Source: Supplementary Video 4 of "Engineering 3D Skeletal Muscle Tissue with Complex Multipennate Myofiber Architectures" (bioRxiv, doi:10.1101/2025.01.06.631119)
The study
The authors 3D print cell-free collagen type I scaffolds whose filaments copy the fibre layouts of different muscles, cast mouse C2C12 myoblasts in a collagen/Matrigel gel around them, and culture them anchored on posts (5 days growth medium, then about 14 days differentiation medium). They then test tissue structure and function.

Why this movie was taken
It is part of the extension to larger, more complex designs. One multipennate tissue is shown from above; its scaffold has three bipennate units, with filaments designed at +/-30° to a central collagen section in each. The tissue is loaded with the calcium dye Cal 520 AM (greyscale, brighter when calcium rises) and field-stimulated between two platinum electrodes (90 V, 10 ms square pulses) at 1, 5, 10 and 20 Hz. The label at top left gives the frequency. Epifluorescence stereomicroscope, 37 °C, acquired at 100 frames per second; no clock is printed, playback speed is not stated, and many file frames are repeats. Scale bar 1 mm.

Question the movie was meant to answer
Does calcium signal in this tissue change with electrical stimulation, where, and how does it depend on stimulation frequency?

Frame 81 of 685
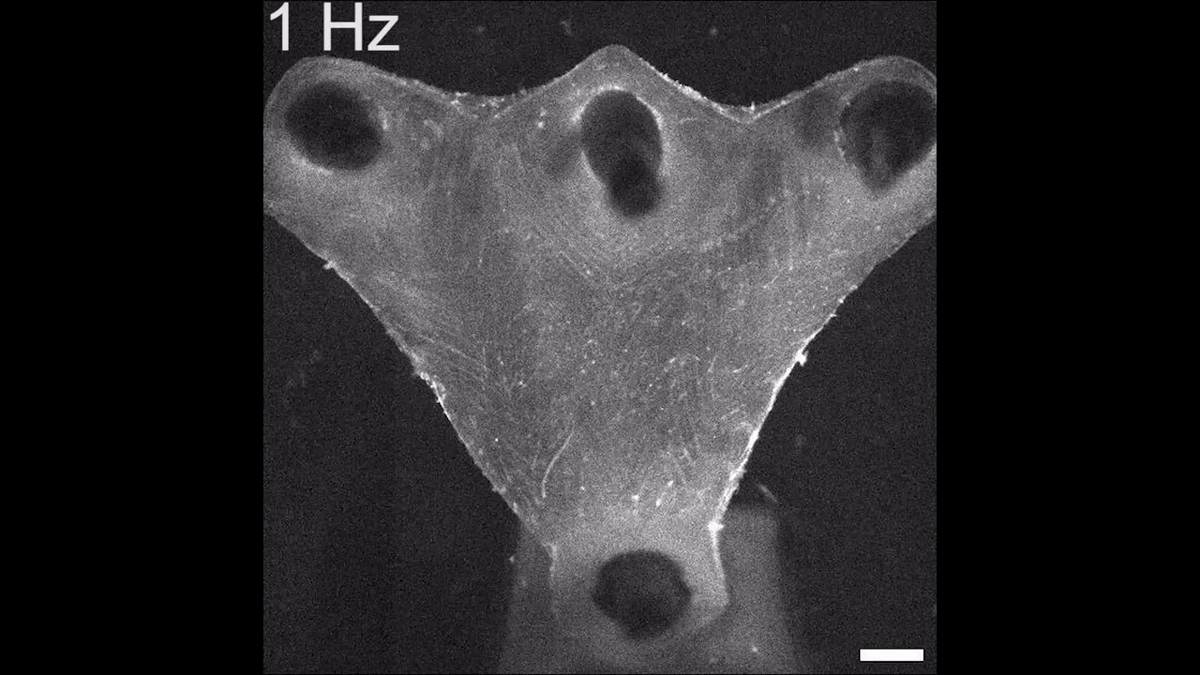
This engineered muscle is a sheet of C2C12-derived cells in collagen/Matrigel, held by four posts and guided by a printed collagen scaffold. Its free edges curve inward between the anchors, as expected when cells pull on and compact a tethered gel. Fine oblique striations on the flanks and a V-shaped convergence below the upper central post suggest that elongated cells, probably myotubes, follow the multipennate design, although much of the middle shows no clear alignment at this resolution.

In skeletal muscle generally, depolarisation activates Cav1.1, which opens RyR1 so that the sarcoplasmic reticulum releases calcium and the myofibrils contract; SERCA then pumps the calcium back. Here the field pulse replaces the motor nerve. Raising the rate from 1 to 20 Hz shortens the interval from 1 s to 50 ms, testing whether calcium clears between pulses or the transients fuse.

The tissue is labelled 1 Hz and shows a moderate, fairly diffuse Cal 520 signal, plausibly a baseline between pulses, but one frame cannot establish that. The brighter margins and scattered bright cells, including one long fibre near the lower post, may reflect dye loading, cell density or thickness as much as calcium, so only changes over time will reveal a response.

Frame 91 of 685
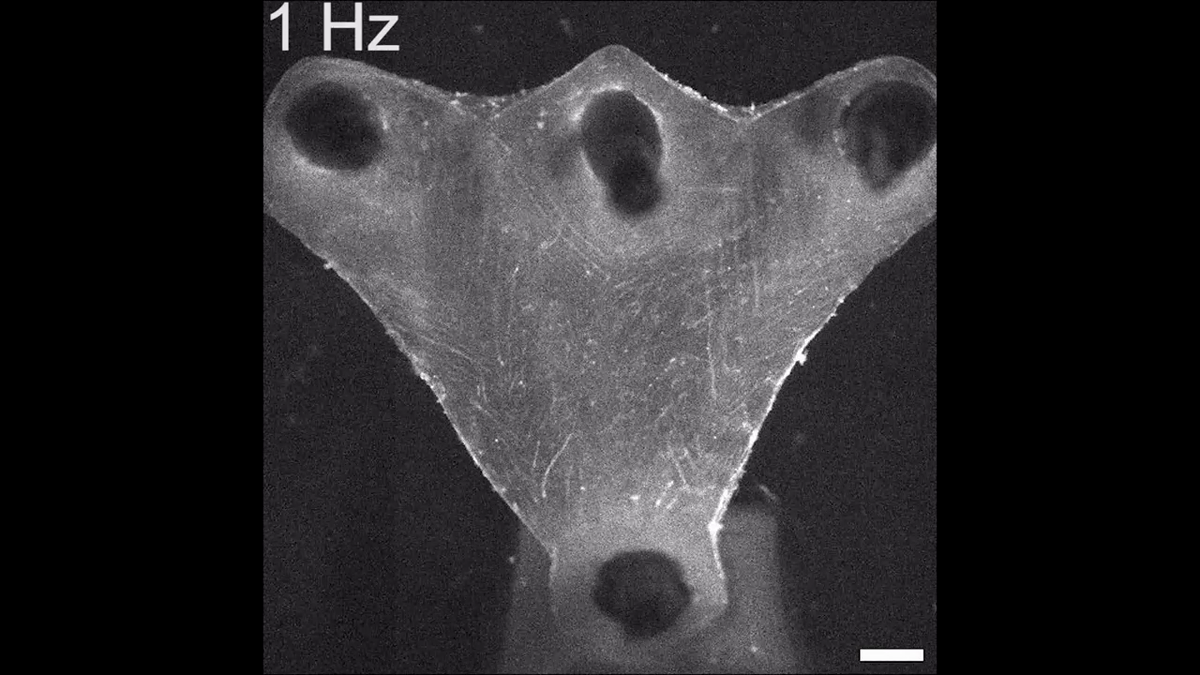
Individual myotubes are firing calcium transients at different times, while the tissue as a whole shows no clear synchronous rise. The long fibre near the lower post loses its Cal 520 signal and lights up again by the current frame, so its brightness reflects changing calcium, correcting my earlier suggestion of mere dye loading or thickness. A shorter neighbour, a kinked cell below the upper central post and long, steep fibres on one flank brighten at other moments.

Several fibres light along roughly 1 mm or more, which fits fused myotubes in which depolarisation spreads along the membrane and triggers sarcoplasmic reticulum release, though end-to-end chains of cells are possible. The decay probably reflects SERCA reuptake.

One shared field pulse should recruit excitable fibres nearly together, so this staggered firing looks more like spontaneous activity, known in cultured C2C12 myotubes, than 1 Hz capture. No whole-tissue shortening is visible.

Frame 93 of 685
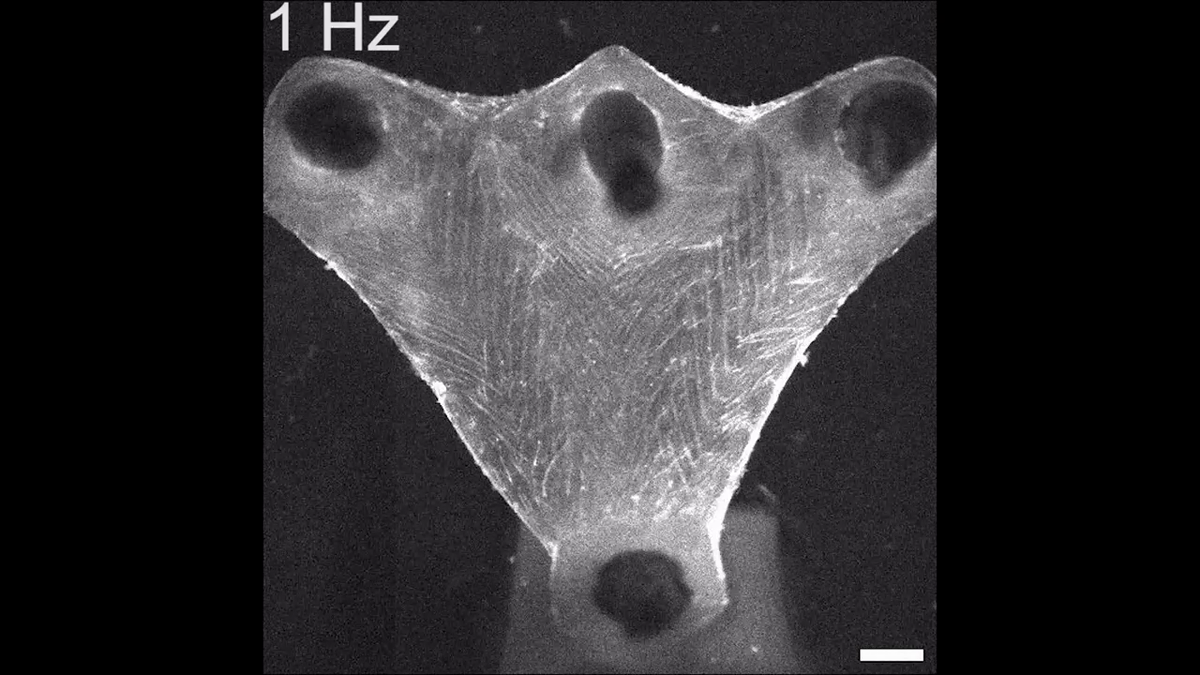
The tissue now fires as a whole: myotubes on both flanks, beneath the upper central post and along the free margins raise calcium together, within one or two file frames. This is the response expected if a field pulse depolarises many myotubes at once, each releasing its own sarcoplasmic reticulum calcium through Cav1.1-RyR1 coupling. No wavefront crosses the sheet, so cell-to-cell spread is unlikely, though this sampling could miss a fast one.

The Cal 520 rise also exposes the architecture. Oblique myotubes fan in from the margins to meet steep, parallel ones in chevrons, so some areas I called unaligned simply held quiet fibres. The margins brighten most, perhaps because myotubes are denser or more mature there; the tissue around the posts and part of the centre change less.

The earlier staggered firing still fits spontaneous activity. The tissue also twitches: a small tag on the brightest margin moves outward by about 20 µm and the opposite margin moves inward by about half as much, while the posts stay put. Myotubes pulling along a concave free edge would straighten it in this way. Repetition must confirm pacing.

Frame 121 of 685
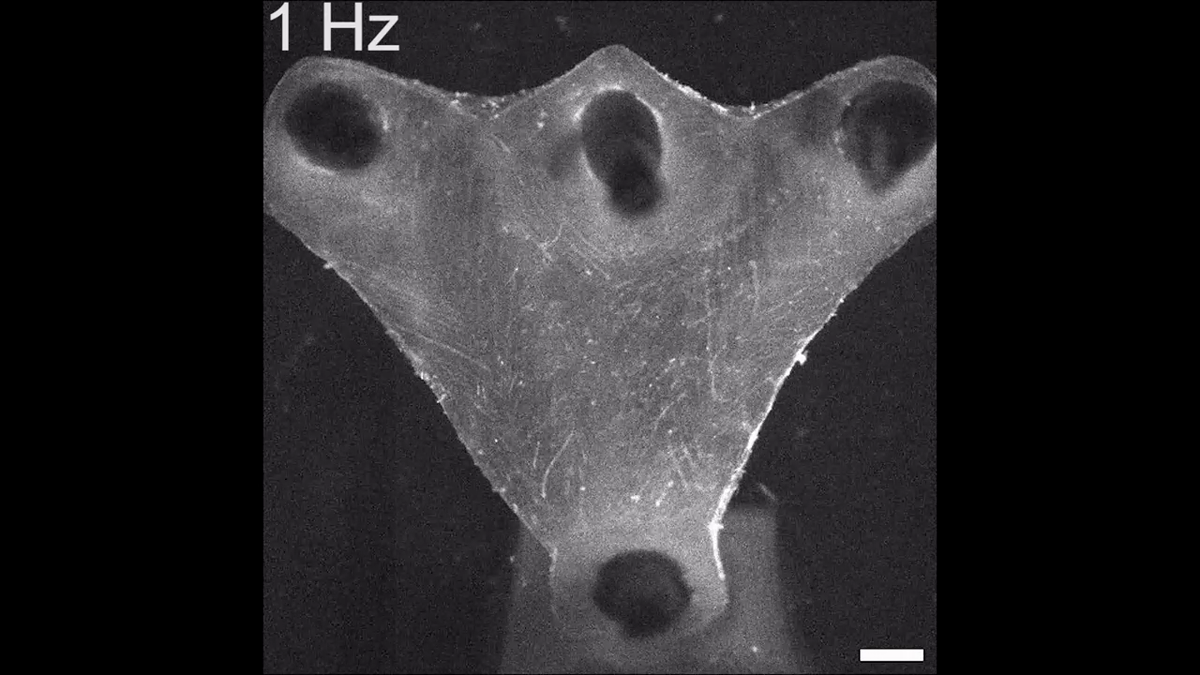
The myotubes clear the calcium from their shared transient and the tissue relaxes, then falls back to local firing. Cal 520 brightness drops in most fibres within about five file frames of the synchronous peak, so the chevrons fade, and the margin tag returns to rest over about the same time. SERCA pumping calcium back into the sarcoplasmic reticulum is the likely cause.

Local firing is not random. Oblique fibres along some 2 to 3 mm of the brightest margin flash together 8, 16 and 24 file frames after the shared peak, a regular rhythm of their own. The long fibre near the lower post fires at 8 and 18 frames, the kinked cell beneath the upper central post at 12 and 26, and steep parallel fibres on the brightest-margin flank as a group at 14, with single members later, including one now.

Spontaneous contraction is known in long-differentiated C2C12 myotubes (PMC6555731). A whole patch flashing as a unit points to local coupling, or to a few long myotubes sharing a pacemaker. Little margin movement accompanies these flashes. No second tissue-wide rise appears, so 1 Hz pacing remains unconfirmed.

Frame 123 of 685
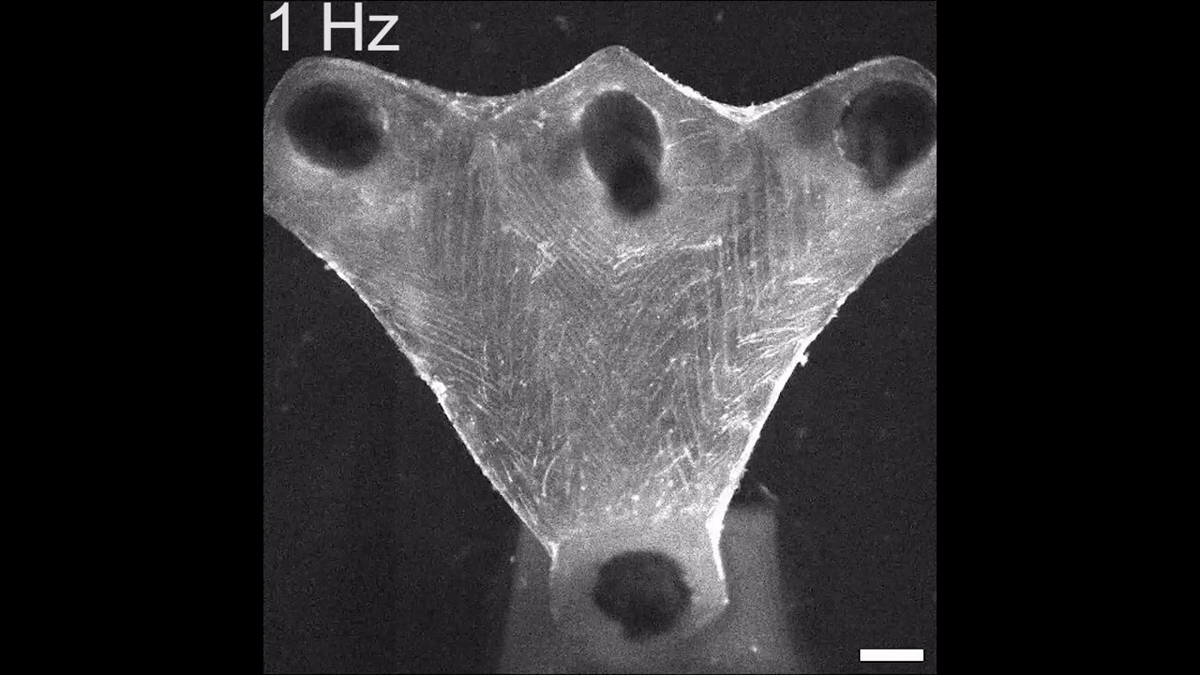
The tissue fires as a whole a second time, which strongly supports 1 Hz pacing, left open in my last note. Within two file frames, myotubes on both flanks, beneath the upper central post and along the free margins raise calcium together, again without a visible wavefront. This rise follows the first by about 30 file frames, matching a 1 s cycle if the movie plays in real time at roughly 30 frames per second.

The same chevrons reappear, so largely the same myotubes seem to be recruited, and their sarcoplasmic reticulum has probably refilled enough to release again. The steep fibre and kinked cell already active just beforehand are lit here too, so spontaneous firing evidently does not prevent the shared response. The response is again strongest in oblique fibres along one lower flank and weak around the posts.

The twitch repeats as well: the tag on the brightest margin again shifts outward by about 20 µm while the posts hold still, so the calcium release is driving contraction against the anchors.

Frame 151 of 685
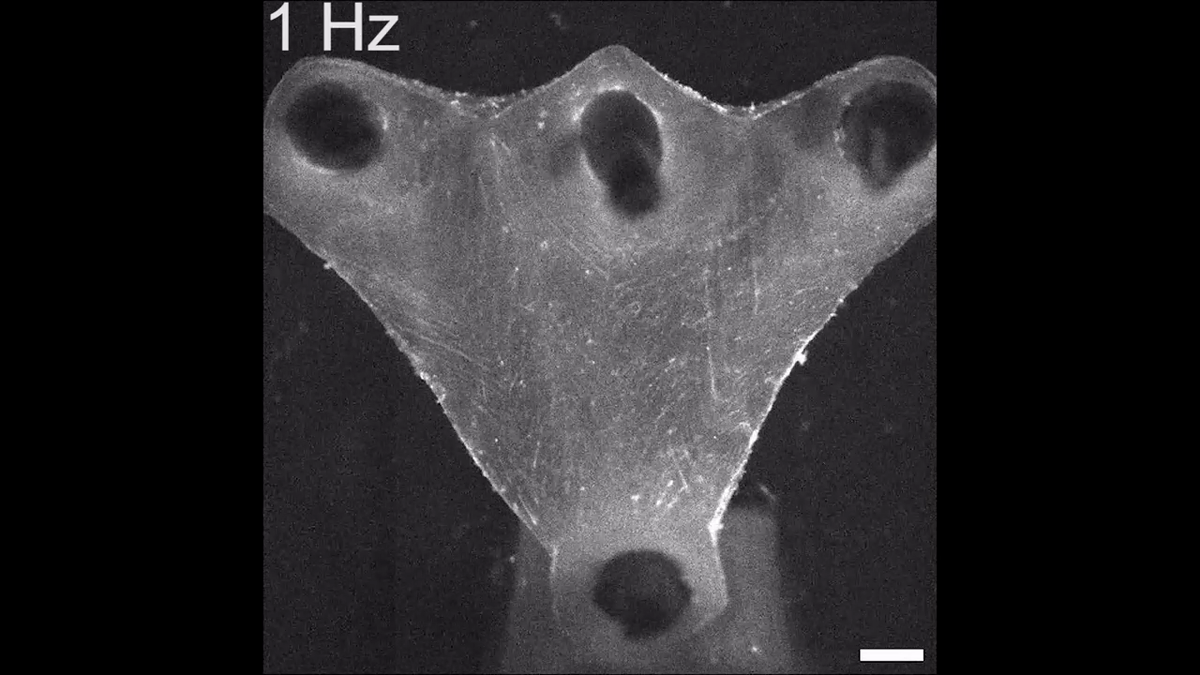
The myotubes clear their second shared calcium load as quickly as the first, and the tissue relaxes and returns to local firing. Within five file frames the Cal 520 signal is near baseline almost everywhere, including most oblique fibres at the brightest margin, where only faint traces persist. This favours local refiring over slow clearance there.

The oblique patch along that margin then flashes as a unit 8, 16 and 24 file frames after the shared peak, exactly as in the previous cycle. Before the pulse it had last flashed only 6 frames earlier, so the pulse appears to have reset its rhythm. Steep fibres fire as a group again at 14 frames, and the kinked cell at 12. Each myotube seems to recover excitability and releasable calcium at its own pace after the shared discharge.

The long fibre near the lower post fires every 8 or so file frames, faster than the shared rhythm, so its membrane is probably intrinsically unstable. Only one or two steep fibres relight at the end, so coupling looks weaker there than within the oblique patch. No third shared rise appears by 28 file frames, consistent with the roughly 30-frame cycle.

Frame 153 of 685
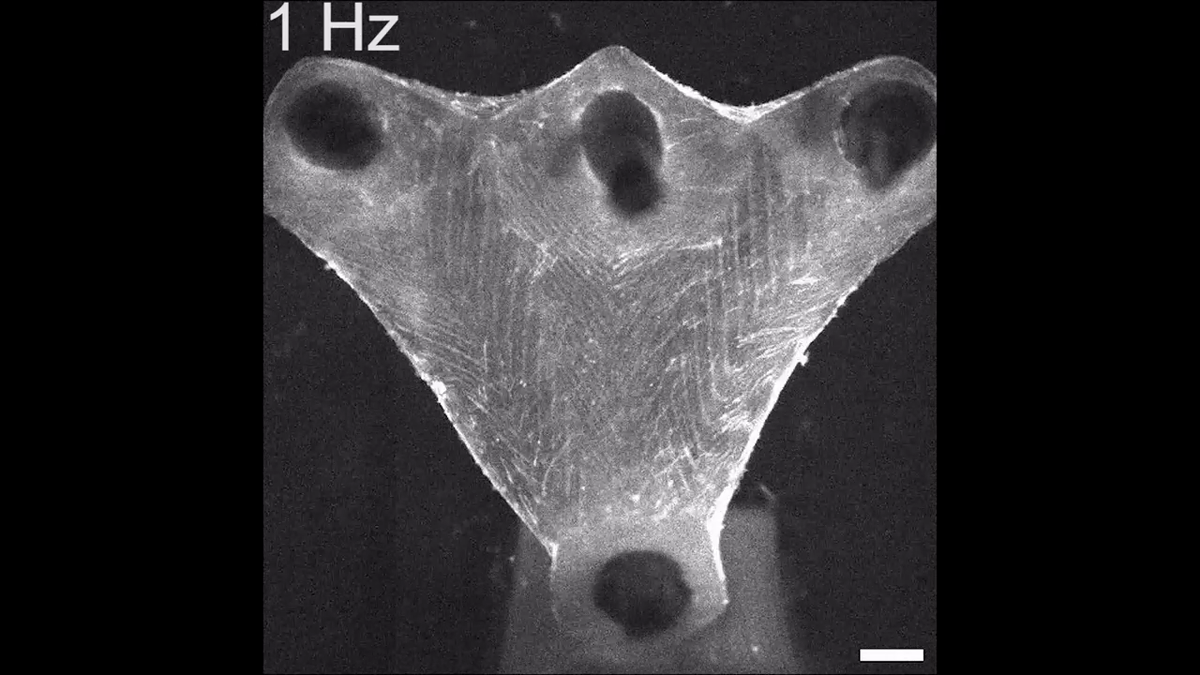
The tissue fires as a whole for a third time, 30 file frames after the second rise, just as the second followed the first. Three evenly spaced responses make capture by the 1 Hz field pulse the clear explanation, with spontaneous firing continuing in between.

Cal 520 brightens on both flanks and along the free margins within two file frames, about 67 ms if playback is real time. That speed suits direct depolarisation of many myotubes and fast sarcoplasmic reticulum release, and leaves little time for a signal to pass from cell to cell across several millimetres. Steep fibres already lit just before join in.

The same chevrons return with no obvious loss of strength, so stores probably refill adequately within each cycle. Near the upper flanks, active myotubes form regular steep rows separated by dim lines, perhaps cell-free printed collagen filaments guiding them. The lower central tissue stays weaker and less organised. The margin tag again moves out by about 20 µm, so the twitch is reproducible too.

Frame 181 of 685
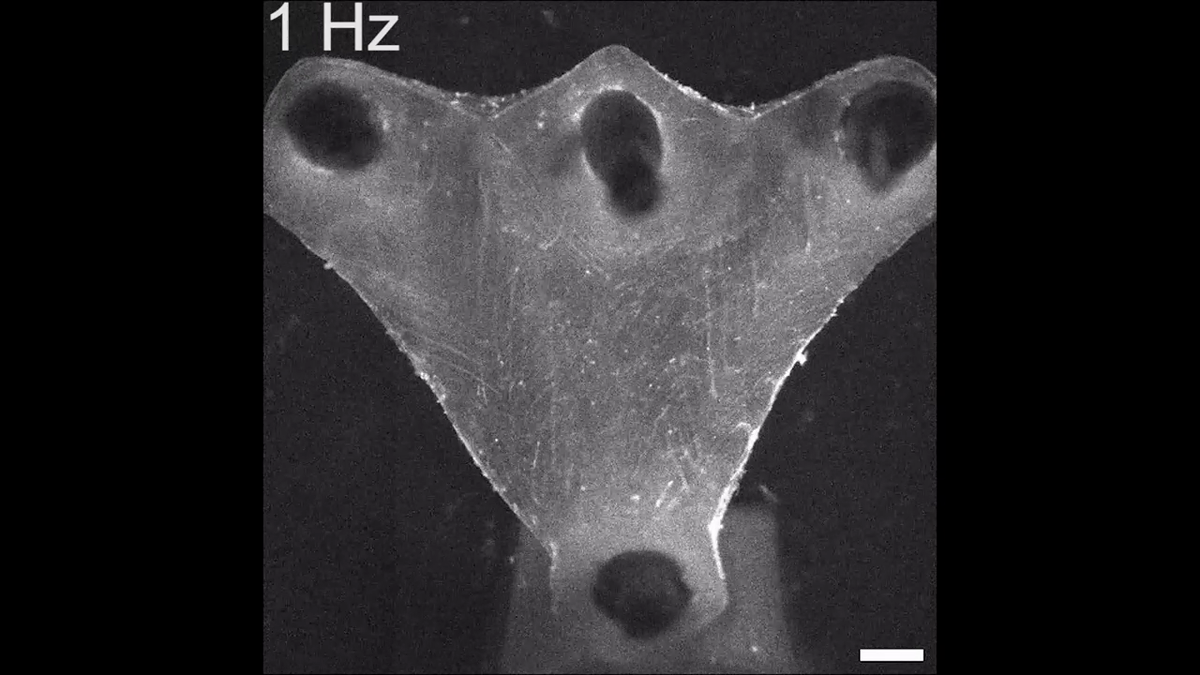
The myotubes clear their third shared calcium load on the same schedule, most Cal 520 signal falling within five file frames as the margins return to rest. The quiet phase is brief. The long fibre near the lower post fires again 6 file frames after the peak, the oblique patch beside the brightest margin at 10, the kinked cell beneath the upper central post at 12, and steep parallel myotubes on the brightest-margin flank light together at 14. The oblique patch then flashes twice more at 8-frame intervals, and one or two steep fibres relight alone at the end.

This order nearly repeats the two previous cycles, although the oblique patch restarts two frames later and more weakly. The oblique rhythm does not divide evenly into the 30-frame cycle, so such locking is hard to explain unless each pulse resets these spontaneously active myotubes. Their firing between pulses is thus intrinsic, but its timing is set by the stimulus, probably because the shared discharge leaves every cell recovering from the same moment.

No fourth shared rise appears by 28 file frames, as expected.

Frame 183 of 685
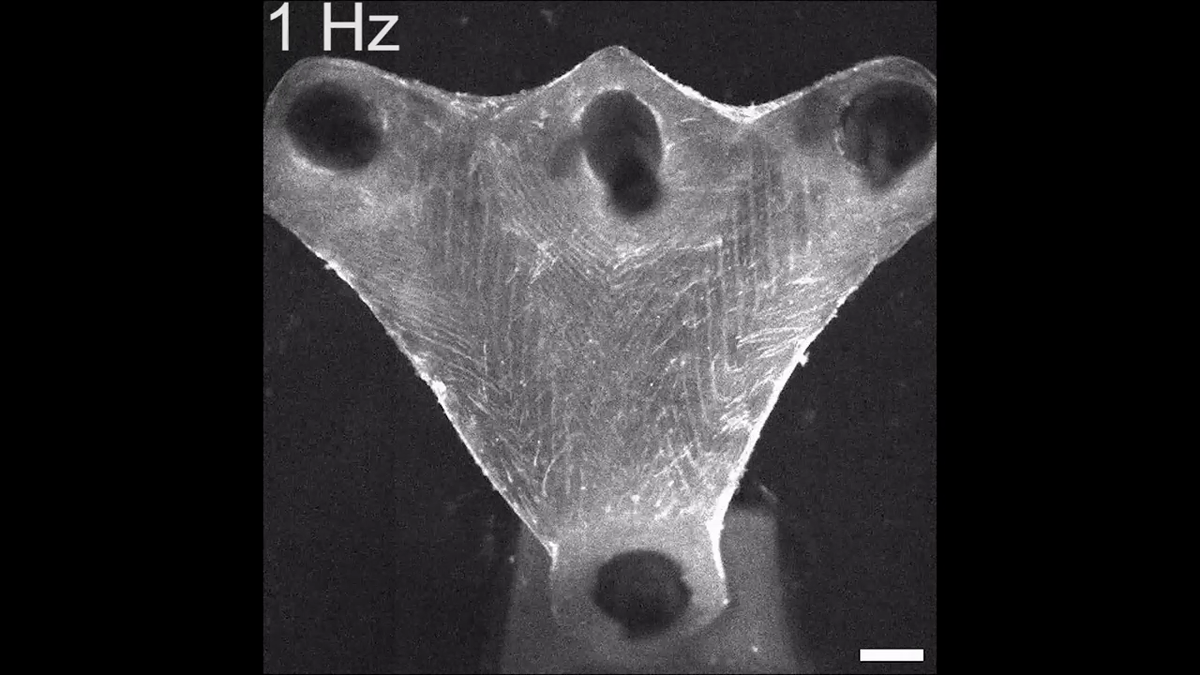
The tissue answers a fourth pulse, again 30 file frames after the last, so 1 Hz capture is now reproducible over three equal intervals. Myotubes go from mostly dark to lit on both flanks, beneath the upper central post and along the free margins, and the steep fibre already active on the brightest-margin flank stays lit. Similar recruitment each time suggests that neither sarcoplasmic reticulum stores nor membrane excitability run down noticeably at this rate.

The shared calcium release shows how the fibres are laid out on that flank. Steep parallel myotubes meet oblique ones from the margin at roughly 60° or more, plausibly the two ±30° sides of one bipennate unit about a slanted axis. Some signals hook from steep to oblique at their lower ends, so myotubes may bend there or two may abut; this resolution cannot tell. The margin tag moves out by about 20 µm with this response, as with each one before, so excitation and contraction stay coupled.

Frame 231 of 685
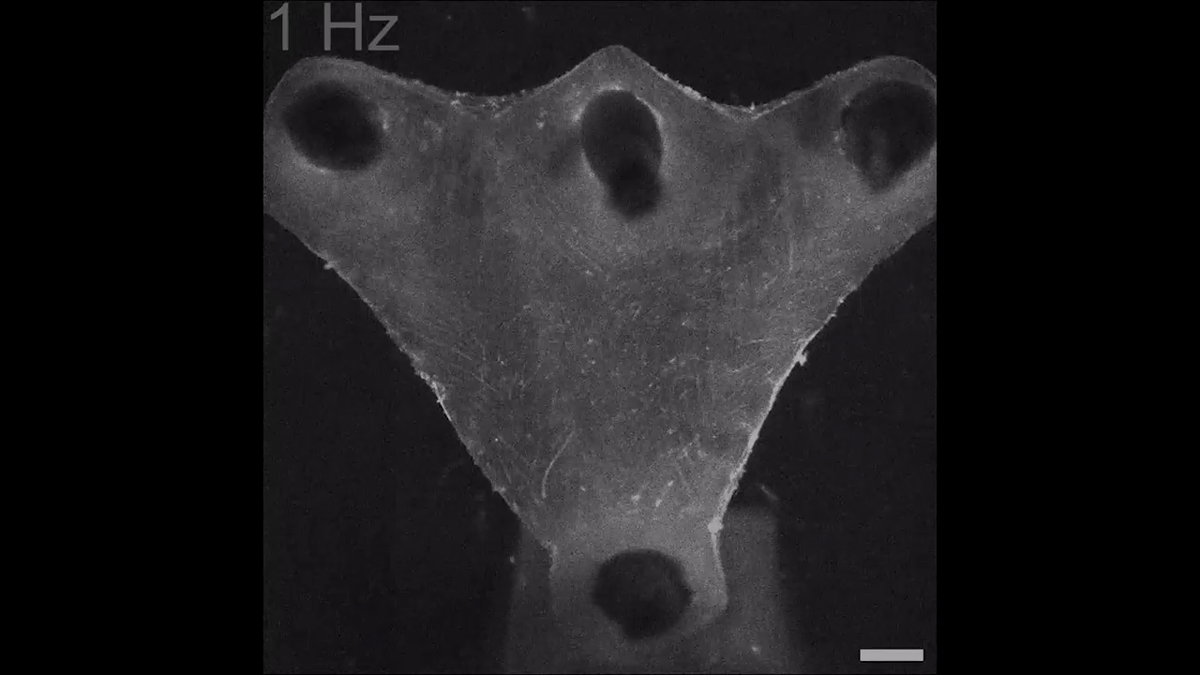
The tissue completes another calcium cycle and answers a fifth pulse, so 1 Hz capture holds. After the fourth response clears, the long fibre near the lower post fires first, at 8 file frames, followed by the oblique patch beside the brightest margin, the kinked cell beneath the upper central post, and the steep parallel group at 14. A fourth cycle with nearly the same timing makes it likely that each pulse resets these spontaneously active myotubes. The oblique patch flashes less strongly than in the first cycles, so its own rhythm is waning.

Chevrons and margins brighten together again 30 file frames after the fourth response and just as strongly, with the same outward twitch of the margin tag, so release and contraction show no decline over five pulses. Afterwards the long fibre, the kinked cell and then the steep group fire again in order.

The final darkening also dims the frequency label, so it is an editing fade rather than calcium loss; the long fibre remains visible through it.

